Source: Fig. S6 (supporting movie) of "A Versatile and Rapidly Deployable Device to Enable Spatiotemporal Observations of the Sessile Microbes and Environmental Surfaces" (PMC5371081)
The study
The authors build a flow channel from double-sided sponge tape that sticks to many materials, and use it to image live bacteria together with the surface they sit on.

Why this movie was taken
To test real-time imaging of a biofilm and its substratum under controlled flow. A 2-day-old Pseudomonas aeruginosa biofilm on stainless steel is exposed to a flow of 1.5 mm/s with 0.1% Tween 20, a non-ionic detergent. Green is EGFP in the bacteria (confocal fluorescence); white/grey is light reflected from the material surface (confocal reflection). Single panel, a 3D rendering of one fixed position seen obliquely, with axes in µm (X and Y a little over 120, Z a little over 60). There are 9 frames, about 7 distinct; no clock is printed and the frame interval is not known.

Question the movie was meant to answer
How do the biofilm and the visible surface look over time under this treatment?

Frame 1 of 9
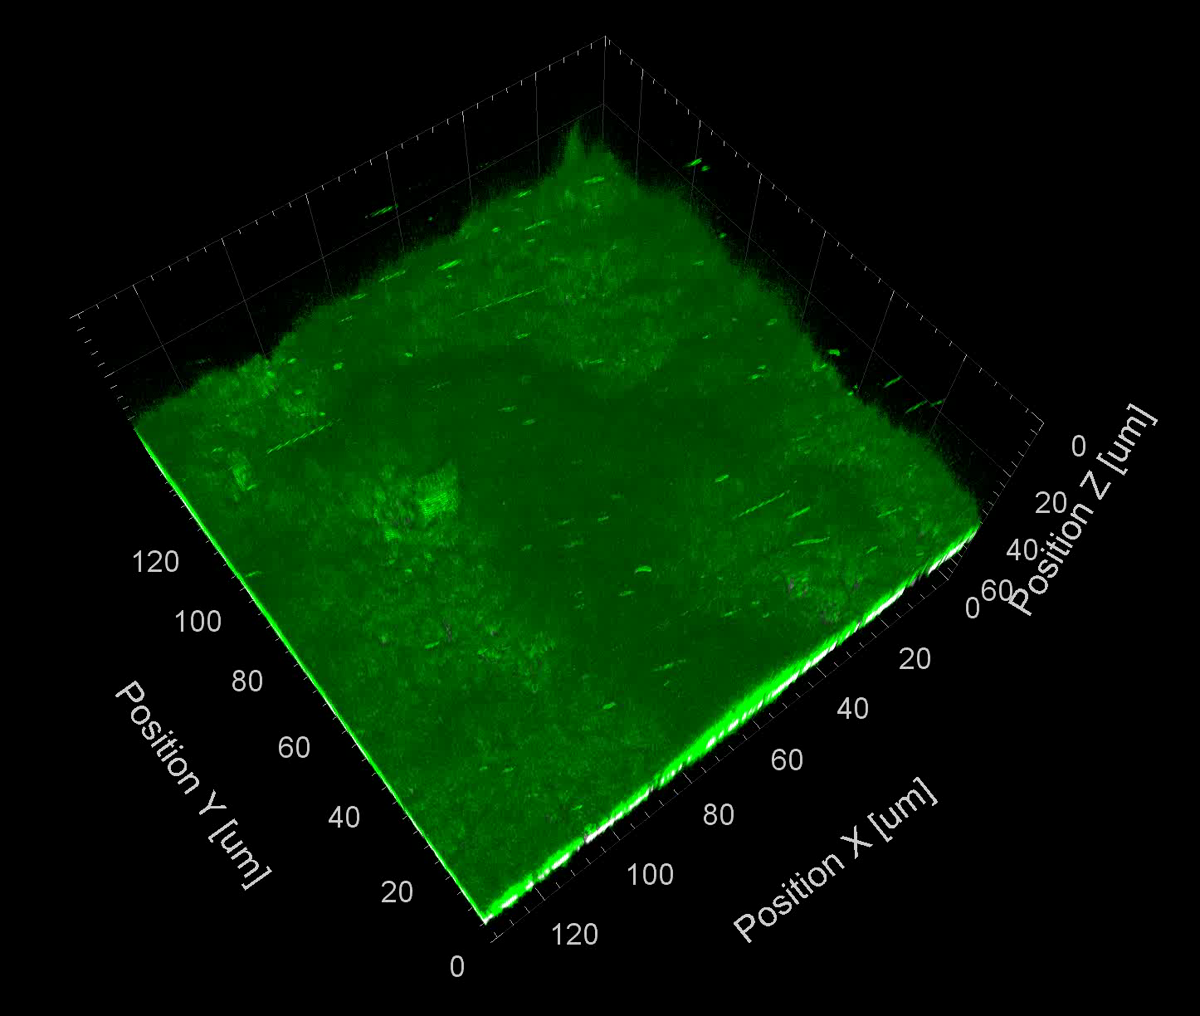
Pseudomonas aeruginosa has built a confluent biofilm over stainless steel, and EGFP inside the cells marks where the bacteria are. In P. aeruginosa generally, pili, adhesins and a matrix of exopolysaccharides (mainly Psl and Pel), extracellular DNA and proteins hold cells to the surface and to one another (PMC6522473, PMC3029257); the matrix is unlabelled here. Two days of growth have left a nearly continuous lawn: steel reflection appears mostly at the cut edge, beneath the EGFP layer. The layer is uneven. It swells into a low mound along one cut edge, and the lawn behind the mound is smooth and dim, whereas it is brighter and rougher behind thinner stretches of the edge. The few grey specks of steel lie only in the rough, bright patches, so those are probably where the biofilm is thinnest.

Short bright dashes and dotted lines, nearly all aligned within about 10 degrees and some lying above the lawn, are probably loose cells carried by flow while the stack was scanned; freely swimming cells should point in more varied directions.

The experiment asks whether 0.1% Tween 20 in a 1.5 mm/s flow can strip this lawn. The non-ionic surfactant could weaken hydrophobic contacts between cells, matrix and metal, while shear pulls on whatever loosens. Removal should expose reflecting steel. The lawn is still essentially intact, so any detergent effect is not yet evident.

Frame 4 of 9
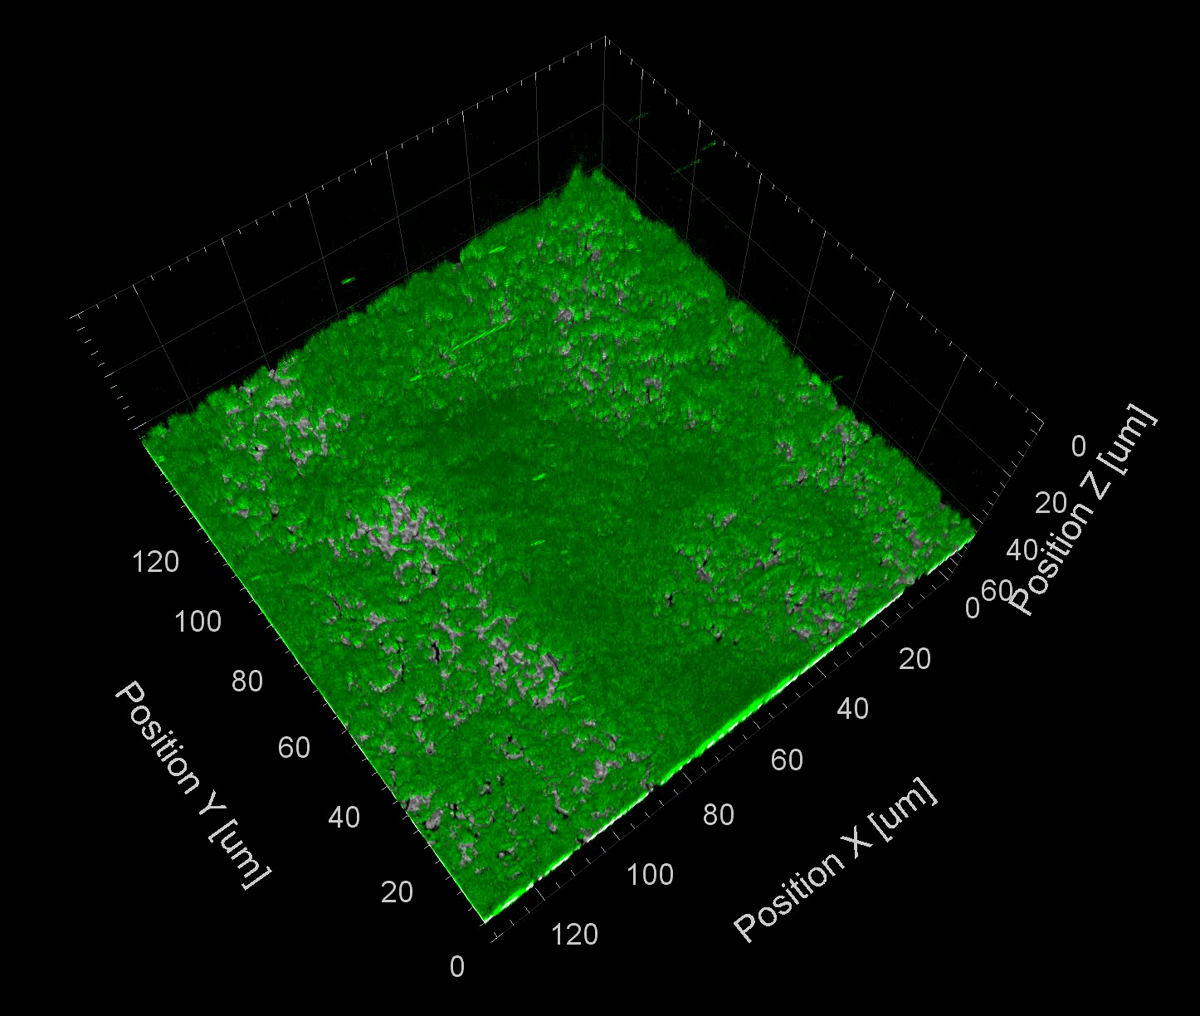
The biofilm is losing thickness, and steel now shows through where it was thinnest. The change built up over the preceding frames: in frame 2 a few specks of steel open in the brightest rough patch, in frame 3 more line up with it in a straight strip running from the far margin toward the mound, and by frame 4 the steel forms small branching gaps, most numerous along that strip. The cut-edge mound has shrunk to less than half its first thickness, and the hazy upper layer is gone, leaving a sharper, granular lawn that still covers about 97% of the field. The gaps are small and lie between remaining EGFP clumps, so the pattern suggests loss of cells and small clusters rather than of a large sheet, though no detachment was caught. Tween 20 probably loosens cell-matrix contacts while shear carries cells off, though flow alone or collapse of the layer could contribute.

Steel emerges mainly at the rough, bright patches, while the smooth central region, continuous with the mound, stays covered, so exposure seems to follow initial thickness. The straightness of the first strip hints that something in the metal beneath also matters.

Fewer streaks suggest fewer loose cells in transit. The brighter lawn probably reflects loss of the dim upper layer, not new EGFP.

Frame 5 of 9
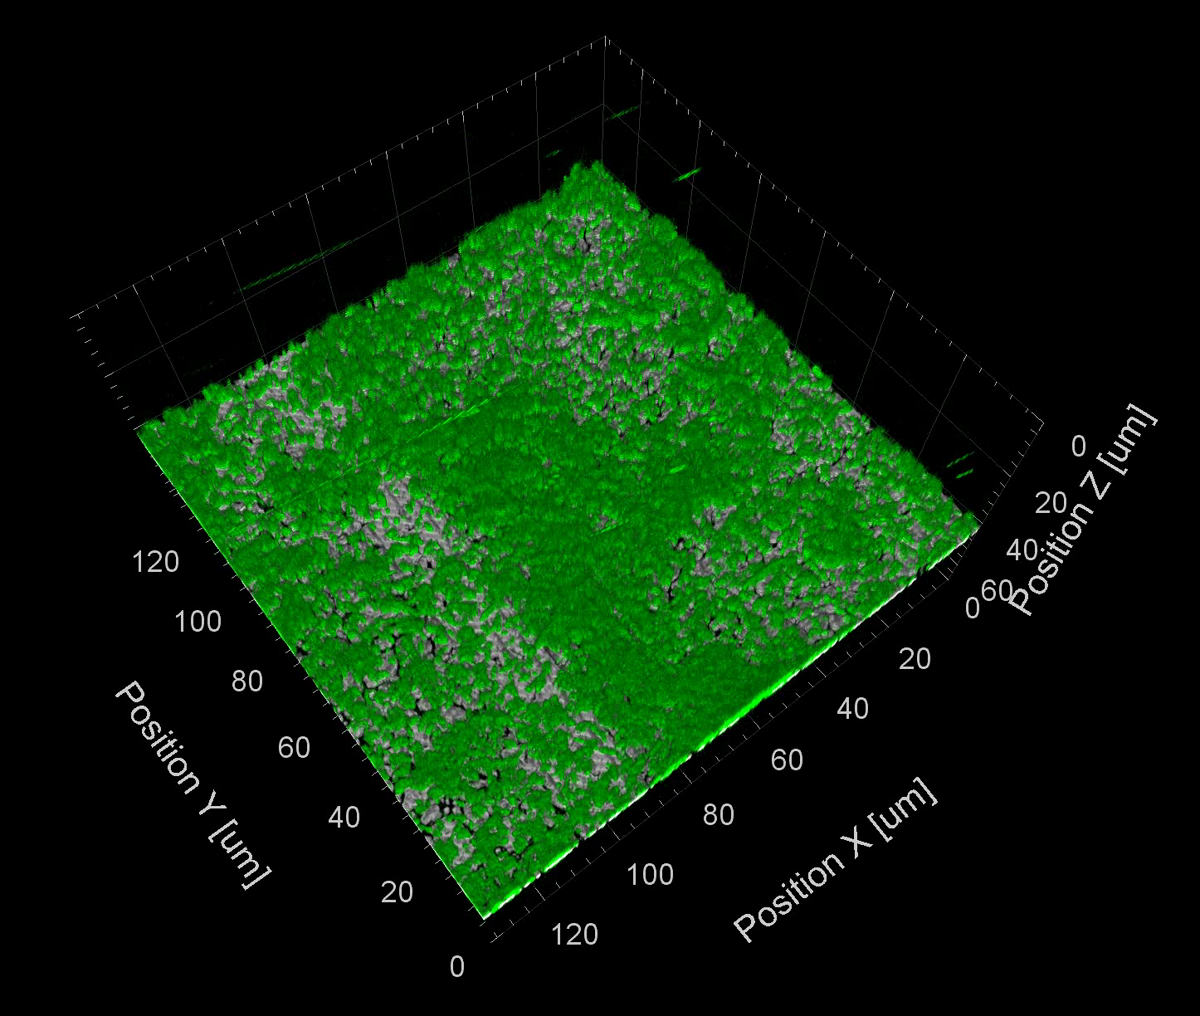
The biofilm is still being worn away, apparently in small units, and more steel is exposed than before: visible cover has dropped from about 97% to about 90%. Existing gaps have widened and joined into branching networks, while new ones have opened toward the back corner and along the far margin. Exposure is still greatest along the straight strip where it began, about a quarter of which is now bare, against about one-seventh of the lawn on its outer side and almost none of the centre beside it. Nearly all the remaining cells still belong to one connected lawn; only a few small EGFP-positive clumps, some perhaps single cells, stand as islands on the bare metal, so local attachment strength probably varies. Cells bordering a gap have fewer neighbours and less shared matrix to hold them, which may be why gaps grow outward.

The smooth central region now looks granular and shows its first steel specks, supporting the idea that thicker areas are exposed later. No large bare area has appeared that would point to a lifted sheet.

Parallel streaks persist above the lawn, fitting loose cells carried by flow, so the earlier drop in streaks need not mean shedding had slowed. Detergent-weakened adhesion plus shear remains the likely cause, but local EGFP loss through lysis or bleaching could exaggerate the clearing.

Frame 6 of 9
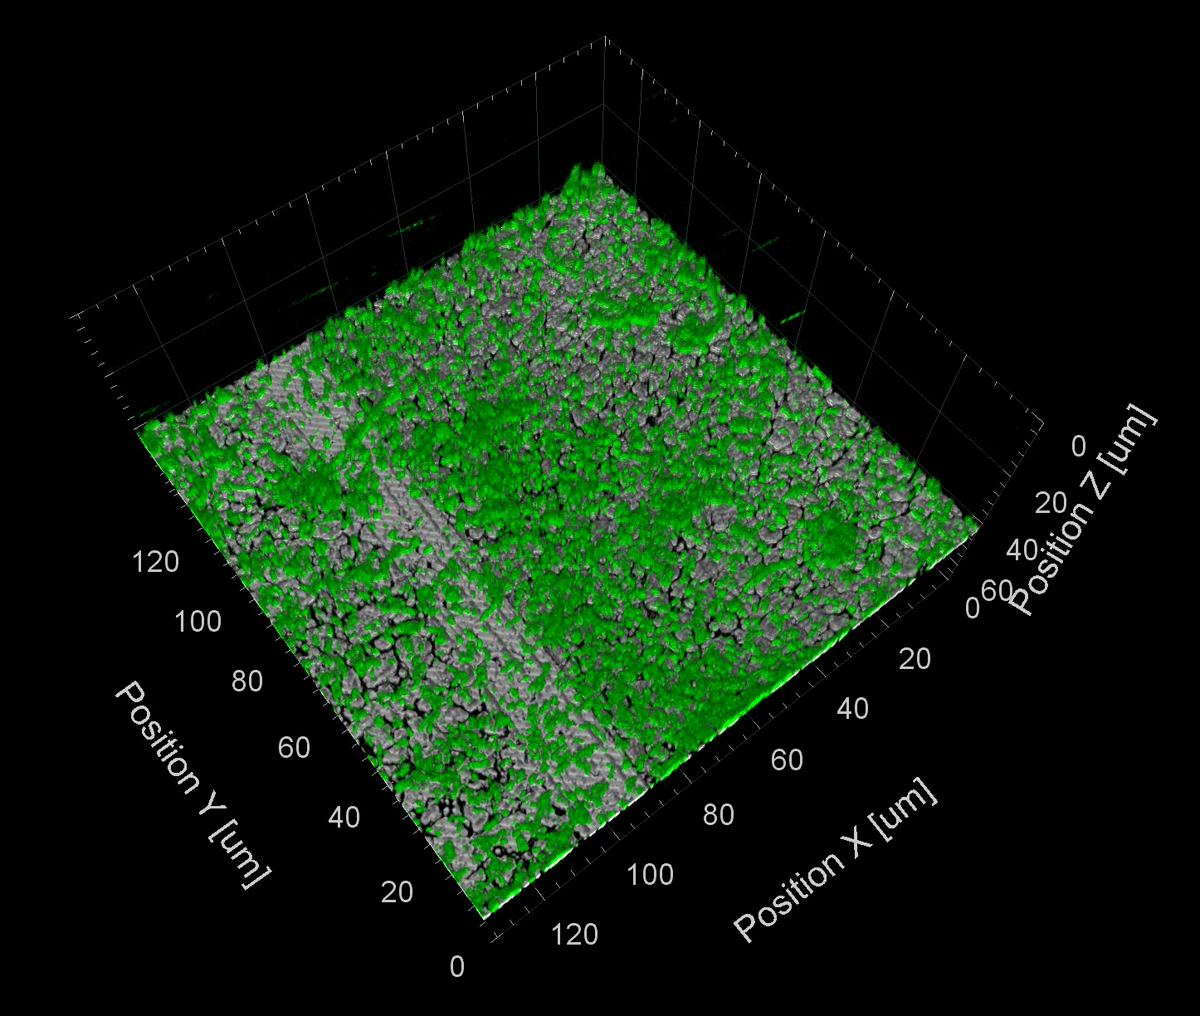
The biofilm is coming apart as a lawn, with visible cover falling from about 90% to about 65%, the largest loss so far, though the unknown frame interval prevents a rate. Most remaining cells still form one perforated, connected network, with clumps and probably single cells already isolated around it. The formerly smooth centre is now riddled with steel but keeps about 80% cover, and dense remnants also lie along the edge where the mound stood, so thicker areas still clear later. Remaining cells stay bright, which argues against uniform bleaching; streaks above the surface fit continued shedding.

Clearing now reveals the metal's own texture: mostly grain-like patches outlined by dark crevices, crossed by a smoother, straight band with lines along its length, probably a scratch or polishing mark. The regular diagonal stripes on it are probably an imaging effect. This band is the strip where steel first appeared, and about half of it is now bare away from one clump, against about 40% of the grainy steel on its outer side and under 20% of the thick centre next to it. Cells on the smoother metal may have less to hold them, so surface texture may shape where cells let go as well as thickness, although the band may simply have carried thinner biofilm.

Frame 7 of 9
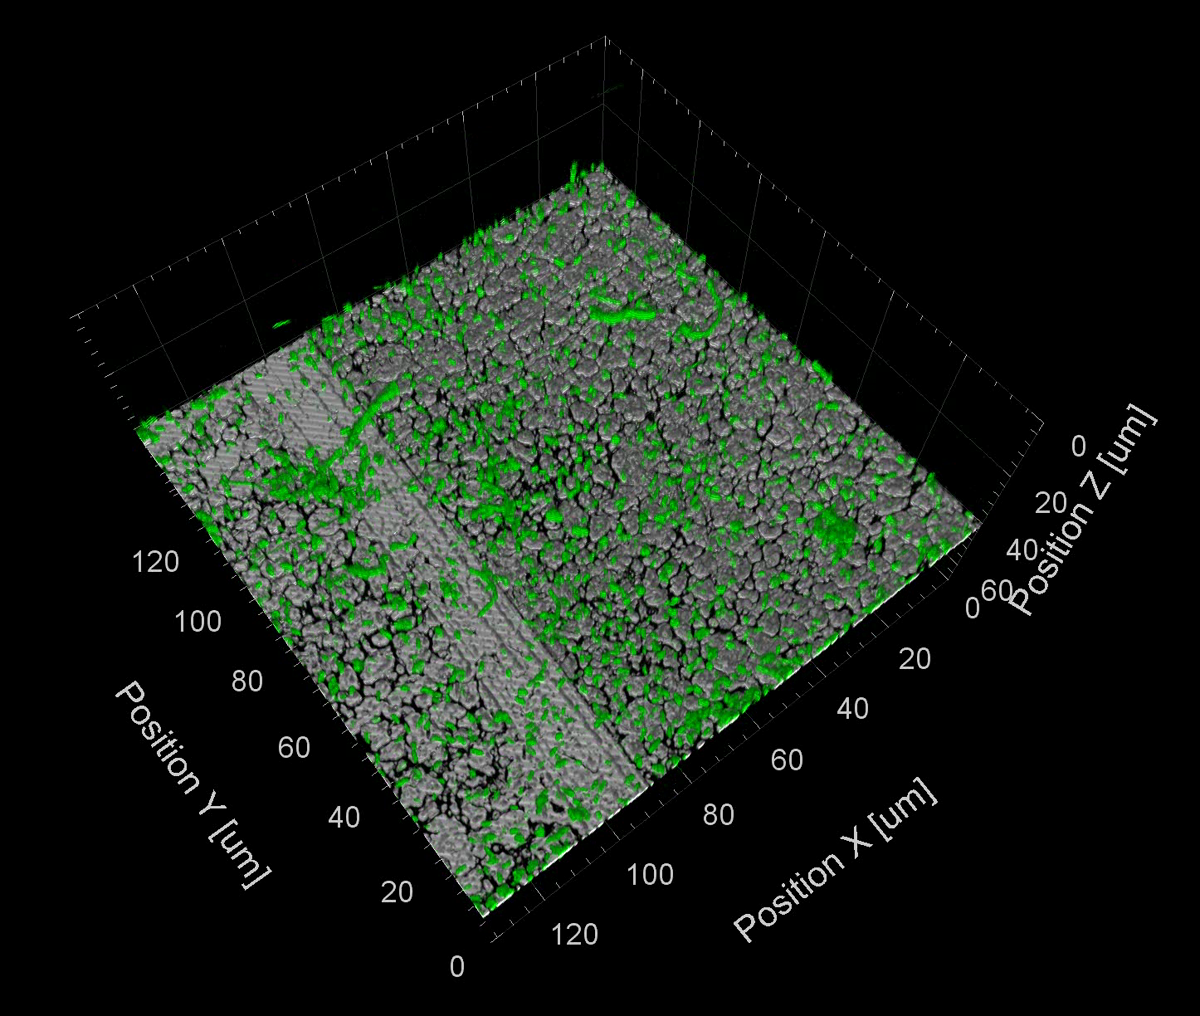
The biofilm has lost its cohesion as a community, in the largest loss of cover so far: from about 65% to about 28%. The connected network has broken into hundreds of pieces, mostly single rods and small groups on bare steel. The once-thick centre has nearly caught up, with about a third of it covered against about a quarter elsewhere, and a remnant persists along the mound's edge. Initial thickness thus seems to have delayed clearing, while direct attachment to metal probably decides which cells stay. Tween 20 with shear remains the likely cause.

Survivors lie both beside crevices and on grain faces, with no clear preference for crevices beyond what their density would give by chance, so shelter there is not evident. The band stays somewhat barer than the grain outside it, but the difference has shrunk, so texture cannot be separated from earlier differences in cover.

Two compact clumps have held their places while shedding cells around them, probably by stronger matrix binding. Long, curved EGFP-positive filaments, some already partly visible before, also remain; the longest is about 20 to 25 µm, against 2 to 3 µm for a typical rod. They may be elongated cells or end-to-end chains; in P. aeruginosa generally, cells elongate when division fails, for example in anaerobic growth (PMC3022656). Fewer streaks above the surface fit a dwindling supply of detachable cells, but one scan cannot establish that.

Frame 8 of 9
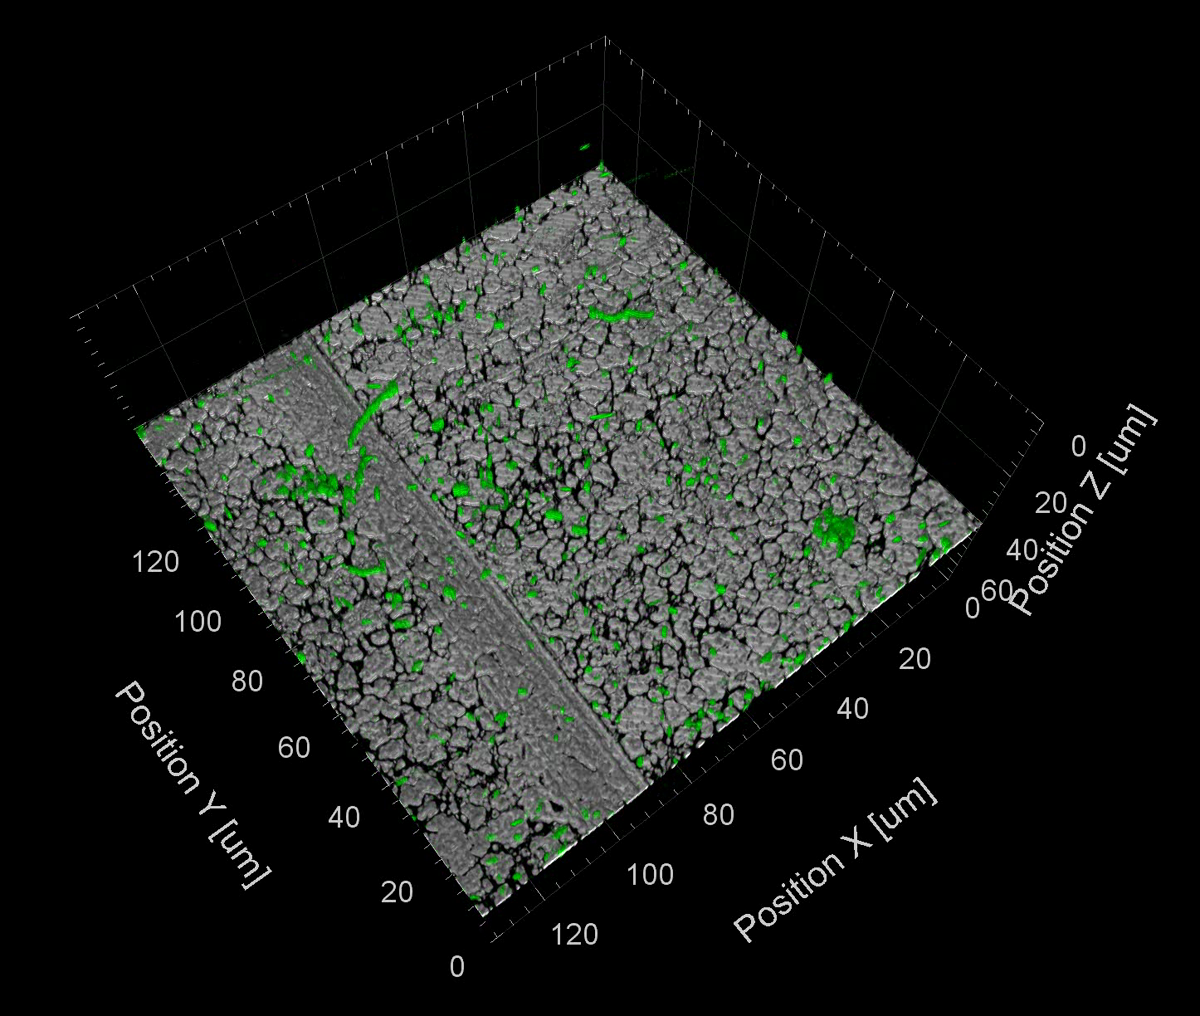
Most of the cells that survived on the steel have now let go, with cover falling from about 28% to about 9%, leaving sparse rods, a few filaments and two clump remnants on nearly bare steel. The centre and mound edge have thinned along with the rest, so the early thickness advantage is almost gone. Cells have been lost from crevices and grain faces alike, so the texture gives no evident lasting protection.

What remains probably reflects adhesion strength. Several filaments and bright cells hold the same positions, though two curved filaments have gone and the longest has lost the end that lay over the clump beside the band, so length alone does not guarantee retention. One compact clump keeps its core after losing cells around it, while the one beside the band has frayed into separate cells, suggesting uneven matrix binding. Tween 20 with shear still fits best, although lysis could remove EGFP too.

The band keeps its edges and the fine lines along its length, as expected of a fixed scratch or polishing mark.

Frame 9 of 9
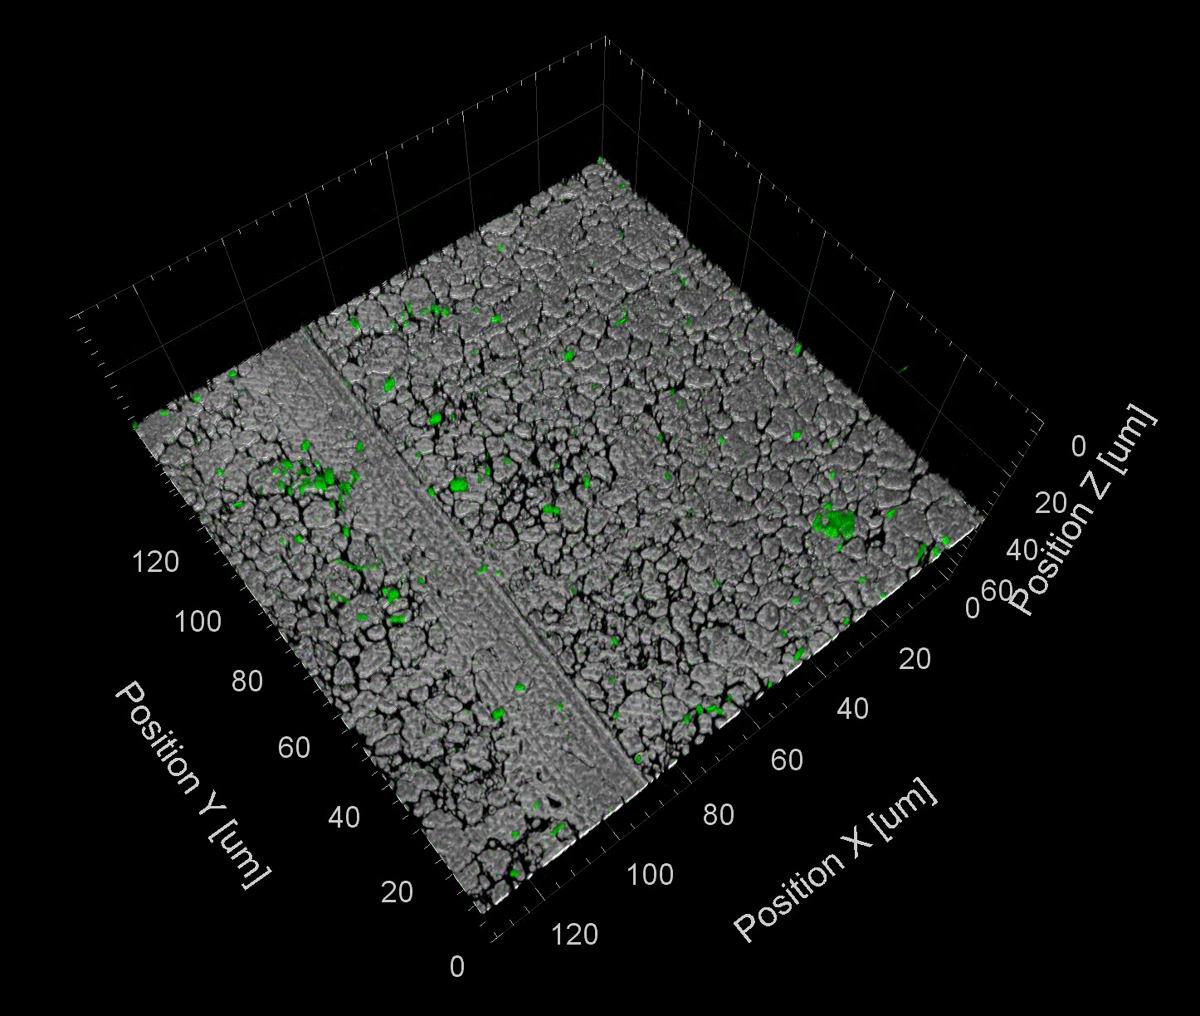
The biofilm is now reduced to a small, firmly held remainder: most of the scattered rods have gone, cover is down to about 3%, and steel is almost bare across grains, crevices and band alike. The cells still present are mainly short, bright rods or tight pairs, nearly all in the same positions as before, so they probably hold the metal unusually strongly rather than having resettled.

The long filaments have largely let go, including the two most conspicuous ones. Their length may give the flow more to pull on, though there are too few to compare fairly with the rods. One curved filament persists as a thin, faint, broken arc, which could mean partial detachment or EGFP loss through damage.

The compact clump survives, somewhat trimmed, and the frayed one beside the band keeps only scattered cells, consistent with uneven matrix binding. Detergent plus shear thus probably removed nearly all EGFP-positive cells, but not all. Unlabelled matrix could remain, and survivors might reseed growth, though viability is untested here. The exposed metal itself shows no clear change.

